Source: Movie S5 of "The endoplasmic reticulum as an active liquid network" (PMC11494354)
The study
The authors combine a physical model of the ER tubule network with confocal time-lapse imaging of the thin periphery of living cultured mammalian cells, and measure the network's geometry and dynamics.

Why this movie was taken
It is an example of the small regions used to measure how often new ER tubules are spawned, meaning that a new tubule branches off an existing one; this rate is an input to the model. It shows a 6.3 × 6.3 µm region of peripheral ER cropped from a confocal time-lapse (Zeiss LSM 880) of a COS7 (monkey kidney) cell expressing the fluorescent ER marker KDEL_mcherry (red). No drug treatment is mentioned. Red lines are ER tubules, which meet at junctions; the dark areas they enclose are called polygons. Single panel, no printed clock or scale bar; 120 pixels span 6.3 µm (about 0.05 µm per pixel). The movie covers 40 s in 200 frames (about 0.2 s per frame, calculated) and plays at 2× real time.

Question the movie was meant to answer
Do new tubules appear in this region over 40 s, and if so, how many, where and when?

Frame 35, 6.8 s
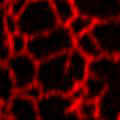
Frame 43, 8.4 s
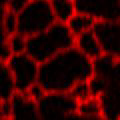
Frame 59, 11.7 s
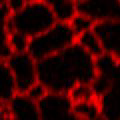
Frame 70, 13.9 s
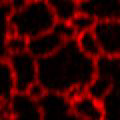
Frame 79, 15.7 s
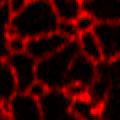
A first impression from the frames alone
Two of three clear new tubules withdraw without a stable connection. Seen: the first branch grows to about 1.2 µm (6.2-6.8 s) and is gone by 7.8 s. The second reaches about 1.7 µm (14.3-15.9 s), its faint tip 0.2-0.3 µm from the far wall, and is gone by 16.7 s. Only the third connects. Inference: the rate of lasting tubule addition could be well below the rate of emergence, with capture or fusion at the far wall as a limiting step. A model that takes spawning rate as input, with each spawned tubule assumed to connect, would then overestimate polygon creation. Only three events were seen, so no success fraction can be given.

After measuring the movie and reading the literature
Some new ER tubules retract without connecting
In this small patch of a living cell, two of three clearly visible new ER tubules grow into a gap and pull back within about 2.5 seconds while the third attaches, which the source paper already measures in 200 tubules and builds into its model.

Two of three clear new tubules in the central polygon withdraw, and one joins. This is one region of one cell. The first appears at frames 31-32, reaches about 1.25 um at frame 35 (6.8 s) and is gone by frame 40. The second appears at frame 72, hesitates, reaches about 1.6 um at frame 78 and is gone by frame 84. The third appears at frame 106, crosses by 109 and stays. Along the second branch's path, 42 branch-free frames never exceed 12 grey levels at the darkest point, while the joined tubule holds 64-102 after frame 108. Frames do not repeat and sharpness is steady. Each branch lengthens and shortens from an attached base, so passage through focus is unlikely, though no z-stack exists to exclude it.

What went against a stronger reading comes first for contact. Both failures show a one-frame rise in the gap, to 43 at frame 35 and 49 at frame 80, which might suggest brief contact. But the file is a 2x enlargement with strong compression blocks, one edge lying in the second gap. Contact, and the reader's 0.2-0.3 um gap, cannot be resolved.

In movie S1, of two tubules followed, one retracts and one connects. These are examples, not a rate.

The source paper already explains this. It says new tubules often stop and retract, calls it catastrophe, and scores 127 fused and 73 not fused. With its rate of 0.25 per second and this polygon's gap near 1.8 um, about a third of attempts should fail, and two or more failures in three has a chance of about 0.27 (my calculation). The region is not unusual.

The reader's inference is right in direction: lasting addition is slower than emergence, and the baseline model lets every tubule grow until it fuses. The supplement counts all new spawning events. But the authors add the connection probability the reader asks for, in Eqs. 10-11 and Fig. 6D-E. That capture at the far wall is the limiting step is not shown; success falling with gap size fits loss during growth. The cause of withdrawal is untested: no microtubule, motor or fusion marker was imaged. Work with purified components shows tubes retracting when a microtubule shrinks or the membrane detaches, a plausible but unproven cause here.

Nothing established remains as new. Whether some failed tips touch first would need raw data, a fusion marker and many tips.

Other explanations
1. Failure after contact with the far wall. For: one-frame partial bridge in 2 of 2 failures here (49 at frame 80, 43 at frame 35; branch-free maximum 12). Against: dimmer than the joined tubule; 2x enlarged file, block edge in the event 2 gap; blur of two nearby bright objects could do the same; paper's success falls with gap size. Needs a fusion marker or raw data; cannot be run. Probability about 0.1 for either event.
2. Tubules moving through the focal plane. For: single plane; event 2 dims at frame 79. Against: tip elongates from a fixed base and reverses, walls and sharpness unchanged. A z-stack would settle it; none exists. About 0.04.
3. Noise, repeated frames or compression making the branches. Against: branch brightness mostly about 70-130 over several frames, branch-free path at most 12. Below 0.02.
4. Unusually low success in this region. Chance about 0.27 under the paper's rate; n = 3 cannot test it.

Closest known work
Nearest: PMC11494354 (source, opened): same cell type and marker, same event, 200 tips scored and modelled. Left as new here: nothing established; only whether a failed tip first touched the wall, which the passages read do not separate and this movie cannot resolve.
PMC7090928 (opened by keyword): membrane tubes on dynamic microtubules in vitro retract when the microtubule shrinks or the membrane detaches, 'similar to previous observations in cells', sometimes extending again; same behaviour with a mechanism, but purified system and no fusion fate.
PMC4033215 (opened by keyword): tubule growth and shrinkage in plant ER; different organism and motor, no fusion fraction in the passages read.
PMC8355327 (opened by keyword): ER network organisation and tubule dynamics in mammalian cells; passage returned does not score fate.
PMC5562884 (search abstract only): yeast atlastin vesicles tether often and fuse rarely; in vitro.

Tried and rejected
My first reading that event 2 met the wall at frame 80: withdrawn as shown, since a compression block edge lies in the gap and the file is enlarged 2x. That event 1 clearly stayed short: also withdrawn, it shows a similar one-frame rise to 43. First polygon gap (1.5-2.0 um) was distorted by merged side spaces; after cleaning 1.7-2.1 um. Focus or noise as the source of the branches: rejected. Unusually low success here: not supported. Late spur at frames 193-200: ambiguous.

